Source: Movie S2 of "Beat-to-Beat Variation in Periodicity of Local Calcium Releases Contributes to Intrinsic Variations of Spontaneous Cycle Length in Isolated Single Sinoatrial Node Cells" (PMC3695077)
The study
The authors isolate single, spontaneously beating sinoatrial node cells from adult rabbit hearts and film calcium over the whole cell with a fast 2D camera, in selected cells together with membrane potential. They test whether local calcium releases from the sarcoplasmic reticulum have any relation to the variation in length from one beat to the next.

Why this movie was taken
It is a representative simultaneous recording from one untreated cell at 35°C. Top panel: fluorescence of the calcium indicator Fluo-4 (greyscale, brighter when calcium rises). Middle panel: total Fluo-4 signal of the cell (red trace, arbitrary units). Bottom panel: membrane potential from a perforated patch clamp (blue trace, axis -70 to 20 mV, dashed line at 0 mV). Camera about 100 frames/s; about 5 s in all, played about 4.6 times slower than real time. The image field is 128 × 40 µm; the bar below the traces is 1 s. The text does not identify the bright spot below the cell.

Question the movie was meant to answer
How does calcium, locally and over the whole cell, change relative to membrane potential within each beat, and does this differ between beats?

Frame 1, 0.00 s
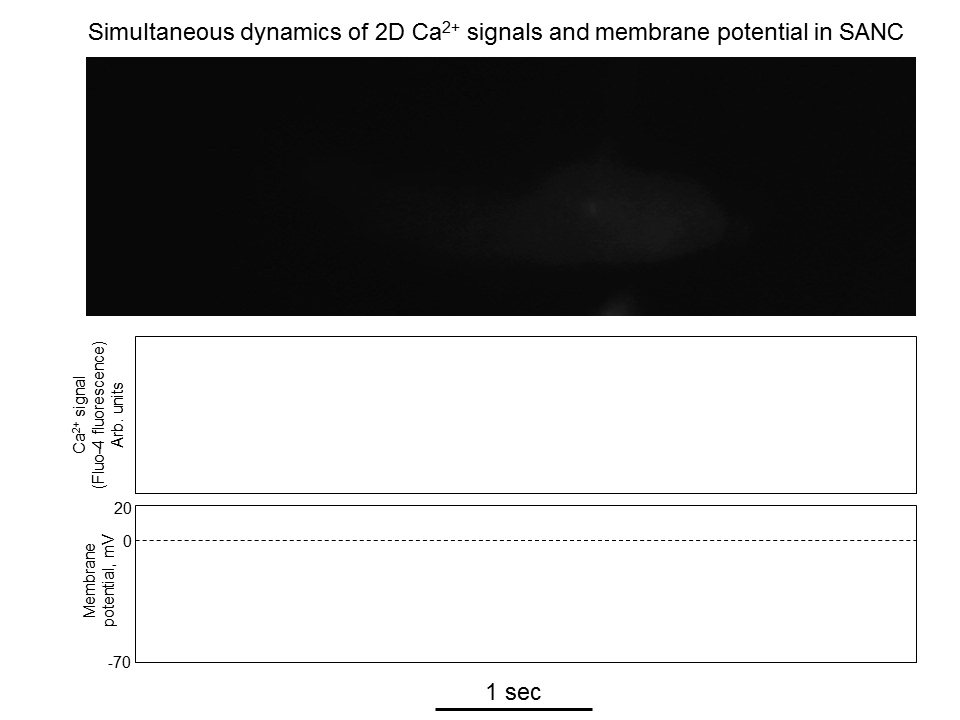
A single rabbit sinoatrial node cell makes its own heartbeat, with no nerve or neighbour to trigger it. After each action potential, its membrane drifts slowly upward (diastolic depolarization) until L-type calcium channels fire the next upstroke. From other work, calcium entering through these channels opens ryanodine receptors on the sarcoplasmic reticulum, and the released calcium floods the cytosol. SERCA then pumps it back into the store, while the sodium-calcium exchanger expels some. Late in diastole, the refilled store can release small local puffs; because the exchanger brings in three sodium ions per calcium removed, these releases add inward current and could hasten the next beat. The experiment asks whether variation in these releases accompanies variation in beat length.

Here the cell's calcium cannot yet be judged: Fluo-4 is faint throughout the elongated body, but the spot outside the cell is just as dim, and a single-wavelength dye needs a second moment for comparison. The thicker end looks brighter than the tapering one, probably because more dye-filled cytoplasm lies in the light path or in focus. A small brighter point inside the cell could be a local release or dye trapped in an organelle; only its persistence or disappearance will tell. Neither trace has begun, so the membrane's phase is still unknown.

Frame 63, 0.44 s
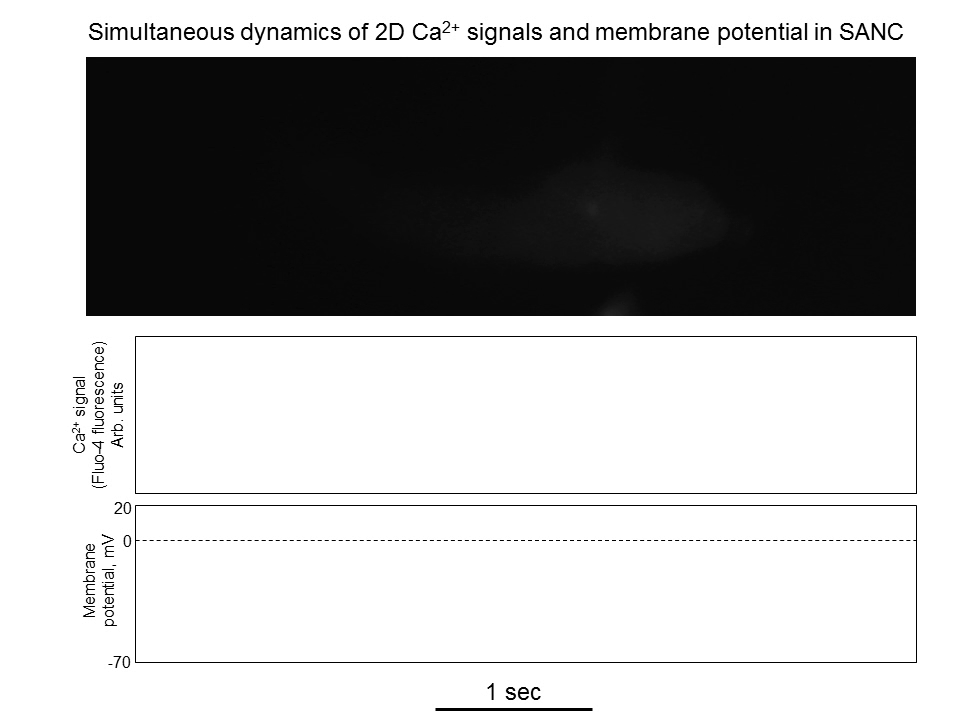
The pacemaker cell's physiology has not yet come into view. The picture is unchanged for about 0.4 s and only just begins to brighten at the end, so the recording has probably not started; at roughly 180–200 beats/min, a typical rate for these cells in other work, a living cell would have shown at least one calcium transient in that time. The stillness is therefore no sign that SERCA and the sodium-calcium exchanger are holding calcium low.

The small bright point is still in place, but in a held picture its persistence cannot separate trapped dye from a local release. Both traces are still empty, so calcium cannot yet be matched to diastolic depolarization.

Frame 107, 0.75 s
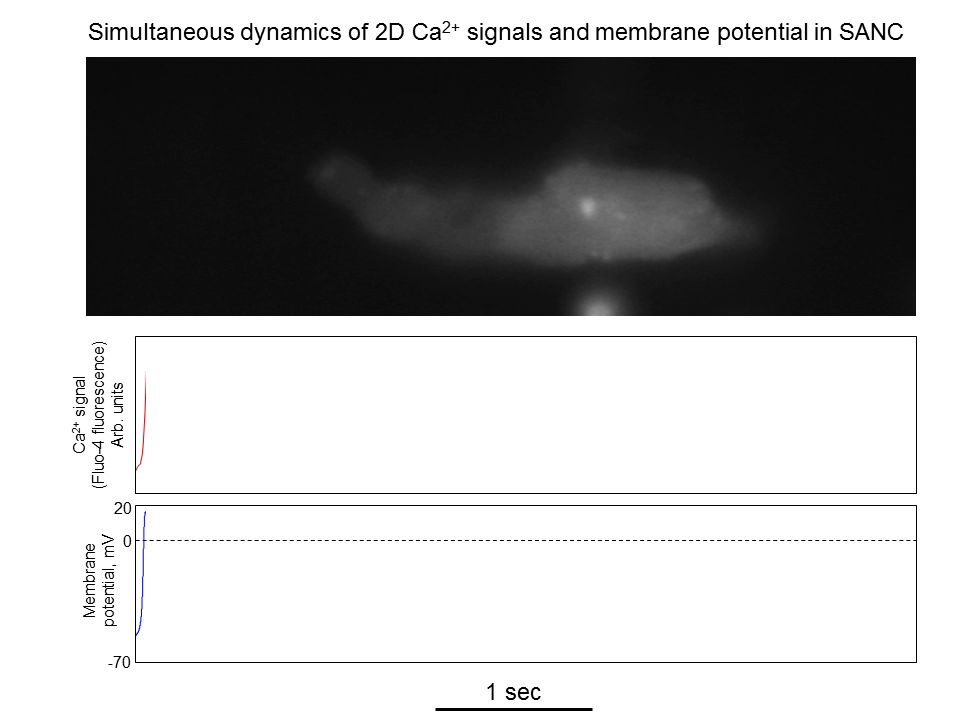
The pacemaker cell fires an action potential, and its calcium rises with it. The membrane goes from about -55 mV, late in diastolic depolarization, through a slow foot into a steep upstroke to about +17 mV, all within roughly 60 ms on the trace's scale. Whole-cell Fluo-4 also has a short foot and then climbs steeply, as expected if L-type calcium entry is opening ryanodine receptors across the cell. The thicker part brightens modestly during the upstroke. The calcium foot could include late diastolic releases or early calcium entry; with no earlier diastole recorded for comparison, local releases cannot be judged here, and at this scale neither signal clearly leads.

Before the traces began, the cell, the small point and the spot outside it brightened together, probably through a fade-in or lamp change rather than a calcium rise. The small point stays fixed through the upstroke, which favours dye in an organelle.

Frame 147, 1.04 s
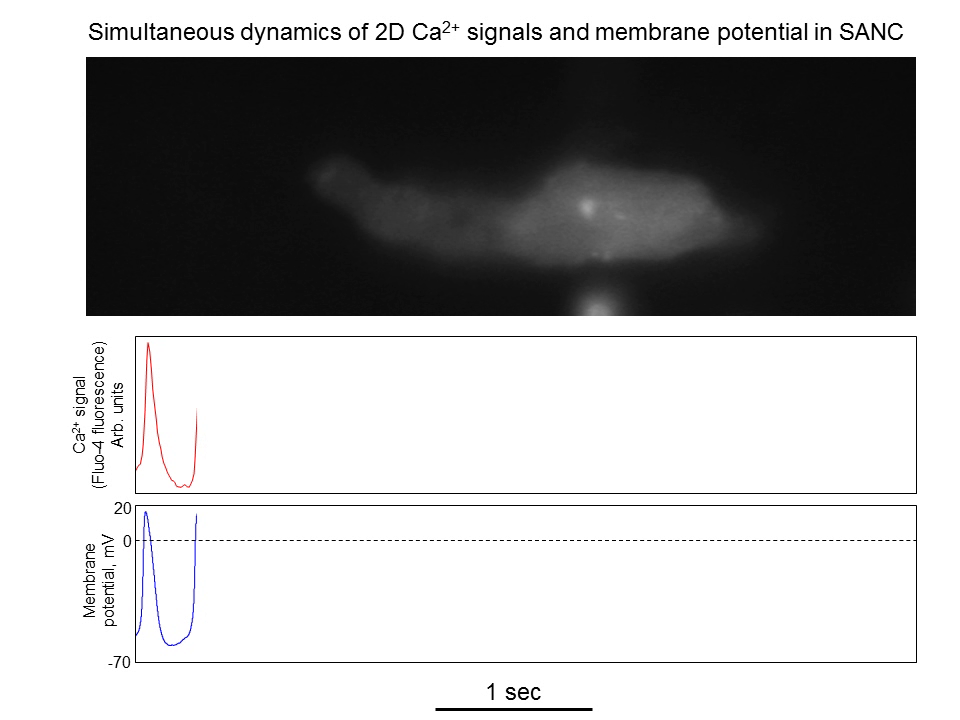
The pacemaker cell completes one full cycle and fires again, about 0.33 s after the first upstroke on the trace's scale, or roughly 180 beats/min. Whole-cell Fluo-4 peaks only about 10 ms after the voltage peak, near the limit of the camera's timing, and the thicker part brightens and then dims with it. The membrane repolarizes to about -60 mV in 0.15 s, probably through potassium current, while SERCA and the exchanger clear calcium.

Calcium is still falling when the membrane begins drifting upward again, so early diastolic depolarization needs no net rise in whole-cell calcium. Exchanger current during this decay and other pacemaker currents could support it.

The cell then makes a small local release. About 60 ms before the voltage peak, with the membrane near -55 mV, Fluo-4 rises by about a fifth over some 30 µm² at the shoulder where the thicker part begins, while most of the cell stays at its diastolic level. The whole-cell signal barely moves until just before the steep upstroke. Store release is the likely source, since calcium entry through the membrane should be less confined. The fixed point is a separate structure and persists.

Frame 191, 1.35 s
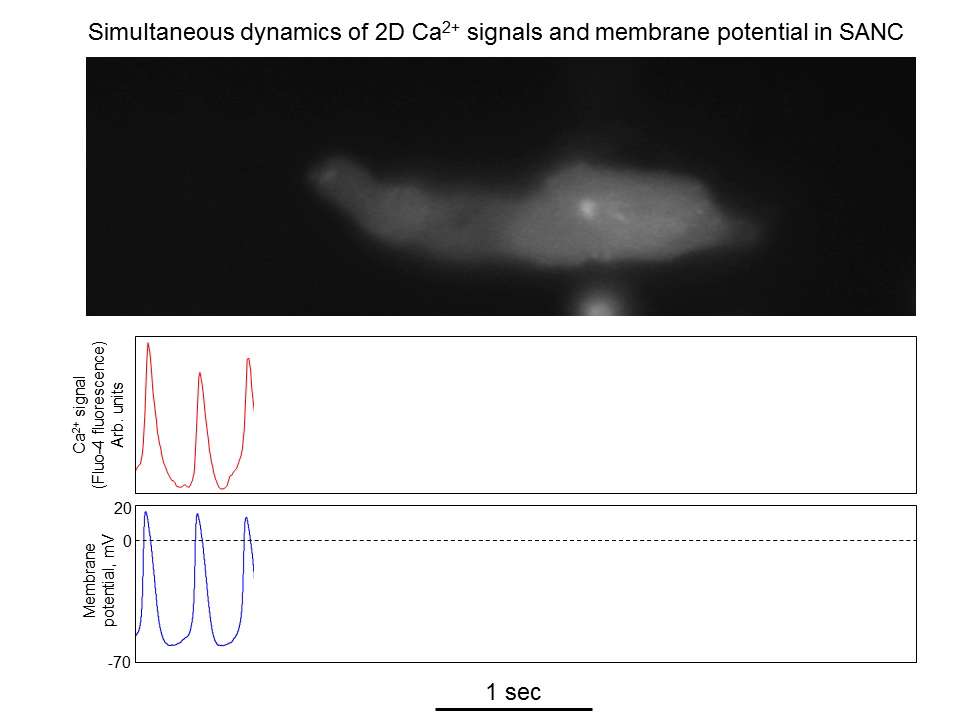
The pacemaker cell releases calcium early in diastole, and mainly from its tapering end. Beginning about 0.2 s after the second voltage peak, Fluo-4 climbs over roughly 30–50 ms by about a third to a half at the tip and less toward the thicker part, which stays at its diastolic level. The rise covers over 200 µm², about a quarter of the cell, and stops short of the thicker part; a second, smaller release then lights the shoulder there. The whole-cell step and slope that precede the third upstroke by roughly 0.1 s are therefore the sum of local events. They start while the membrane is still near -60 mV, where L-type opening should be slight, so release from the sarcoplasmic reticulum is the likeliest source. Exchanger current from it could help depolarization.

This cycle lasts about 0.31–0.32 s against 0.33 s, the expected direction, but the difference is close to the camera's sampling limit and rests on one pair. The calcium transient also differs, recovering partway from the smaller second peak. The whole cell then brightens, so the local releases merge into the beat's cell-wide one.

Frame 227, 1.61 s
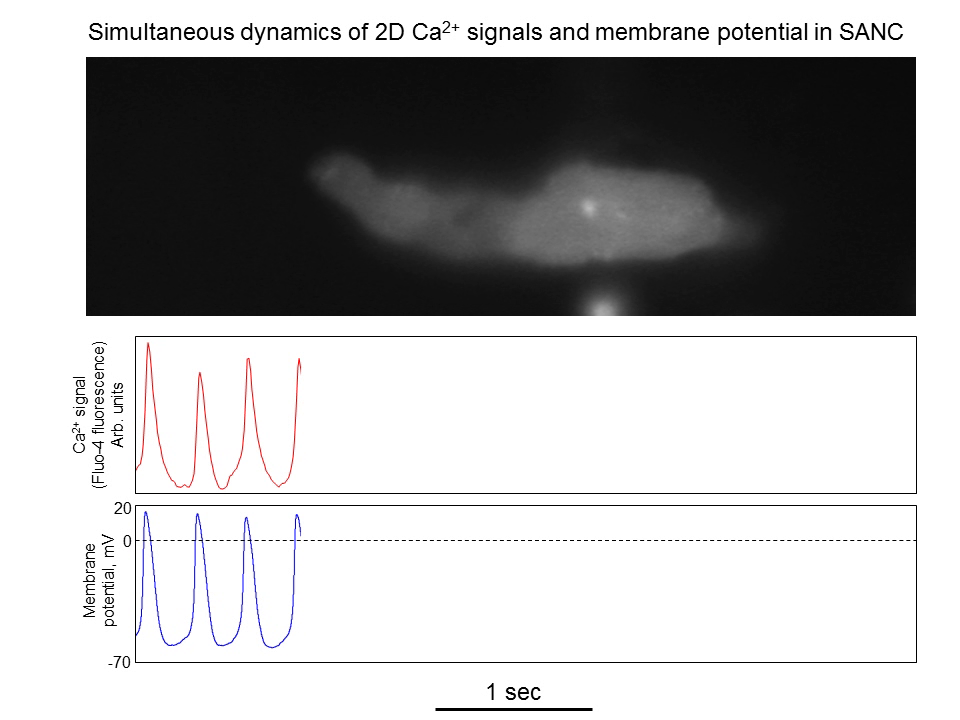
The pacemaker cell completes a third cycle and fires again after about 0.32–0.33 s, but the large early release from the tapering end does not recur. After the third beat, calcium falls for nearly 0.2 s, against roughly 0.13 s after the second, probably as SERCA and the exchanger work through a larger transient. The membrane reaches about -61 mV and starts drifting upward some 40 ms before calcium bottoms out, so again early depolarization begins without a net calcium rise.

Calcium then climbs gently for several tens of milliseconds before the steep upstroke. In this time the cell shows only weak local rises, each about 10 µm² and 15% above the diastolic level, at the shoulder and the lower edge of the thicker part. Smaller and later release with a cycle perhaps 10 ms longer fits a link to beat length but remains near the sampling limit. The fourth transient matches the third in height, so a large early release is not needed for that amplitude.

The tapering end stays brighter at rest than before its release, so a small change in its shape or focus probably added to that signal. The fixed point outlasts the calcium decline, further favouring trapped dye.

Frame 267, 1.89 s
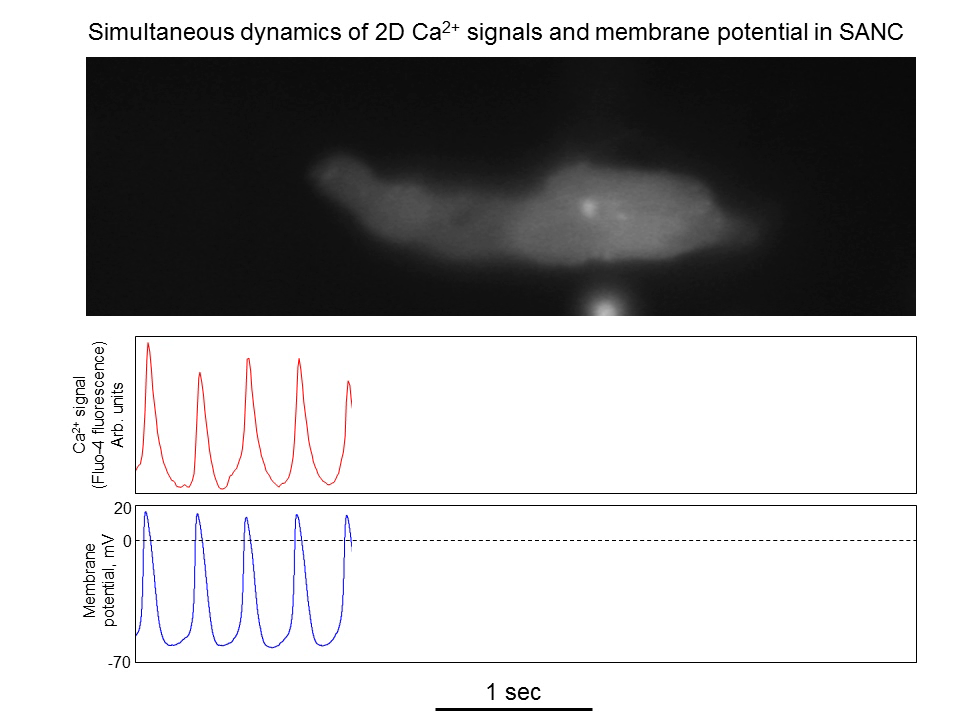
The pacemaker cell completes a fourth cycle and fires again after about 0.32 s, but with the smallest calcium transient so far. The action potential peaks at nearly the same voltage as the one before, so a weaker depolarization is unlikely to explain it. Fewer ryanodine receptors may have opened, because the store was less full or some receptors had not recovered; neither is measured here.

Diastole resembles the previous cycle: calcium falls for about 0.2 s, the membrane starts drifting upward while it is still falling, and a gentle calcium rise covers the last several tens of milliseconds. The early tapering-end release seen before the third beat is again absent, with little change in beat length. During the upstroke the membrane is already above 0 mV when calcium is at most about halfway up, so most of the transient follows the steep depolarization, as expected for release triggered by L-type entry.

The gentle rise begins as local releases. About 60 ms before the voltage peak, near -52 mV, Fluo-4 rises by a fifth to a quarter at the shoulder of the thicker part and at its far end, in patches of about 25–35 µm². The shoulder has now released before several beats, so it may hold a group of ryanodine receptors that recovers early.

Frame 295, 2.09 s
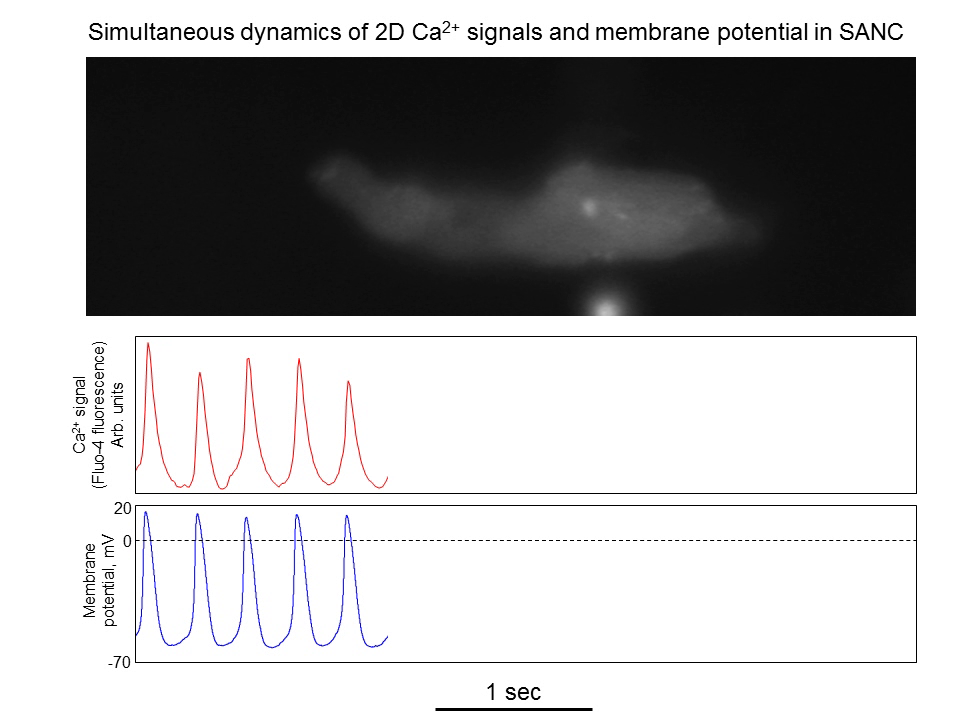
The pacemaker cell clears its fifth transient and enters late diastole, with no sixth upstroke yet. The membrane repolarizes to about -61 mV in roughly 0.15 s, while whole-cell Fluo-4 keeps falling for about 0.2 s after its peak. The cell body dims as SERCA and the exchanger probably lower cytosolic calcium.

This decline lasts as long as those after the larger third and fourth transients, so my earlier suggestion that a larger load explains the longer fall is weakened. What set the second cycle apart is more likely the early calcium release that cut its decline short.

Over the last 50 ms or so calcium turns up by about a tenth of the transient, while the membrane moves to about -55 mV. Its main source is local: the shoulder of the thicker part lights up over about 60 µm², a third above its diastolic level, with a weaker rise in the tapering end, while most of the thicker part stays quiet. Such release can feed exchanger current, and the two signals climb together as positive feedback would predict, but low-threshold calcium channels could also contribute at this voltage. The fixed point persists beside the shoulder.

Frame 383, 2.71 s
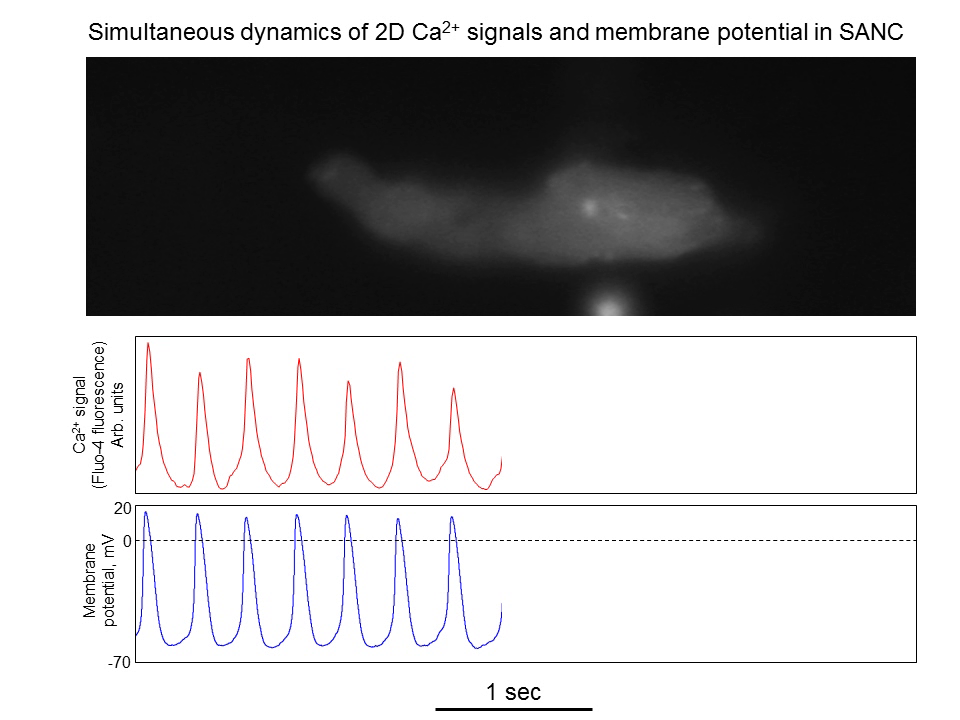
The pacemaker cell fires its sixth and seventh beats and starts an eighth upstroke, and the sixth cycle runs against the simple expectation. Calcium stops falling at a higher minimum than in earlier diastoles, then climbs for about 0.13 s in an uneven slope, yet the cycle is the longest so far, about 0.35 s. Local releases make up this slope: about 90 ms before the voltage peak, one of nearly 50 µm² appears in the stretch between the thicker part and the tapering end, a third above rest, and a smaller one at the thicker part's lower edge. The membrane drifts to roughly -50 mV and lingers there before the upstroke. The idea from the second cycle, that an early calcium rise goes with a shorter beat, is therefore weakened: a slower approach to threshold may simply leave more time for release.

The seventh transient is the smallest yet, although the voltage peak is similar. Diastolic release may have left the store less full or some ryanodine receptors refractory, but the third beat, also preceded by an early rise, was large.

Calcium then falls to about its lowest level and rises in a step before the eighth upstroke. As the step begins, Fluo-4 brightens for some 30 ms around the main fixed point, either a local release there or a brief focus change of that point; the shoulder and lower edge of the thicker part follow.

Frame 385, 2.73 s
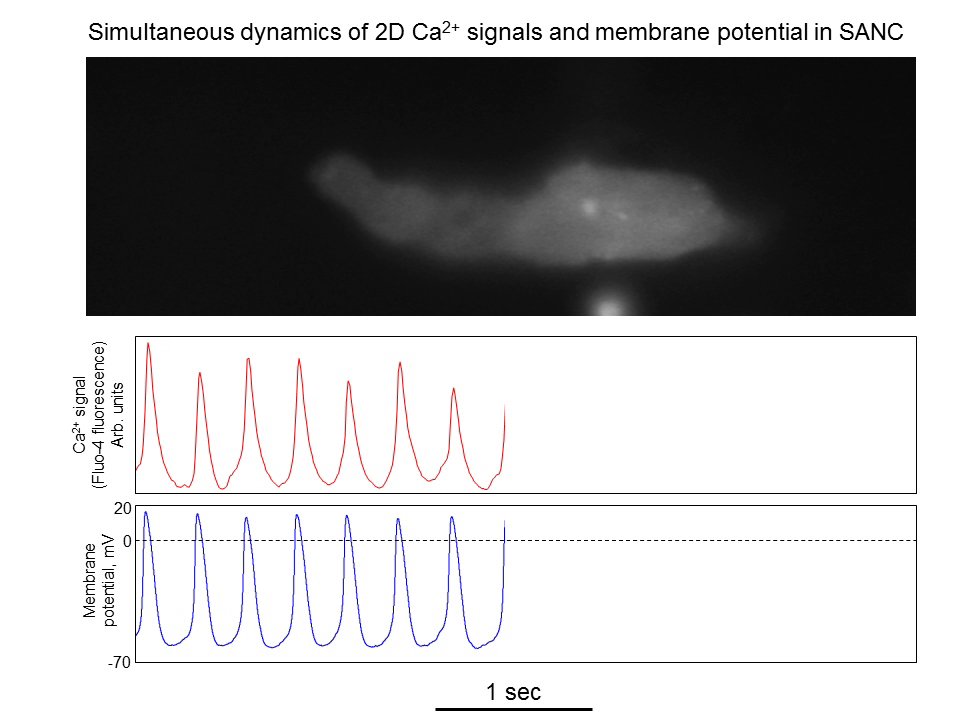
The pacemaker cell goes through most of its eighth upstroke, and its calcium release becomes cell-wide. In about 20 ms on the trace's scale the membrane climbs from roughly -35 mV to above +10 mV, while calcium goes from about a third to over four fifths of the seventh transient's height. That steep phase fits L-type entry opening ryanodine receptors in many places at once: just before it, local release stood out at the shoulder and lower edge of the thicker part, and now that part becomes more even and the tapering end brightens too. The two fixed points add no more than their usual constant excess as cytosolic calcium climbs, so they probably hold trapped dye.

The step in calcium began about 0.1 s before this upstroke, yet the cycle already measures about 0.35 s between voltage peaks, as long as the one before. This again argues against a simple rule that earlier whole-cell calcium rise means a shorter beat. The transient has not peaked, so its final size is unknown.

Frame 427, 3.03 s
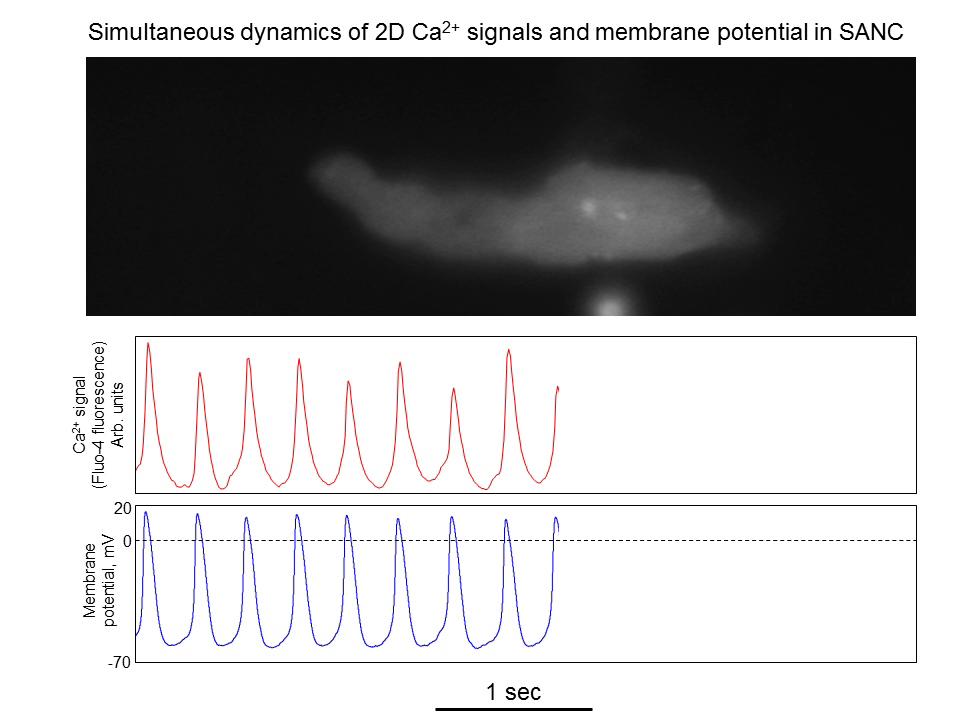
The pacemaker cell completes its eighth calcium transient and fires a ninth, and the transients now alternate large and small. The eighth is nearly as tall as the first, while the ninth turns over at about the height of the small seventh; together with the fifth and sixth, that makes small, large, small, large, small. Voltage peaks differ by only a few millivolts and do not follow this order, so the change probably lies in the release machinery. After a large release, the store may be only partly refilled or its ryanodine receptors still recovering; neither is measured.

After the eighth transient, calcium falls for nearly 0.2 s to a slightly higher minimum than after the seventh. The membrane again starts drifting upward about when calcium bottoms out, then both rise together into the upstroke. The cycle lasts about 0.32 s, against 0.35 s before it, without an unusually early whole-cell calcium rise.

Local release precedes this beat too: faint patches appear about 0.1 s before the voltage peak, then the shoulder of the thicker part rises by about a quarter over 30 µm² some 65 ms before it. The cell body then brightens broadly.

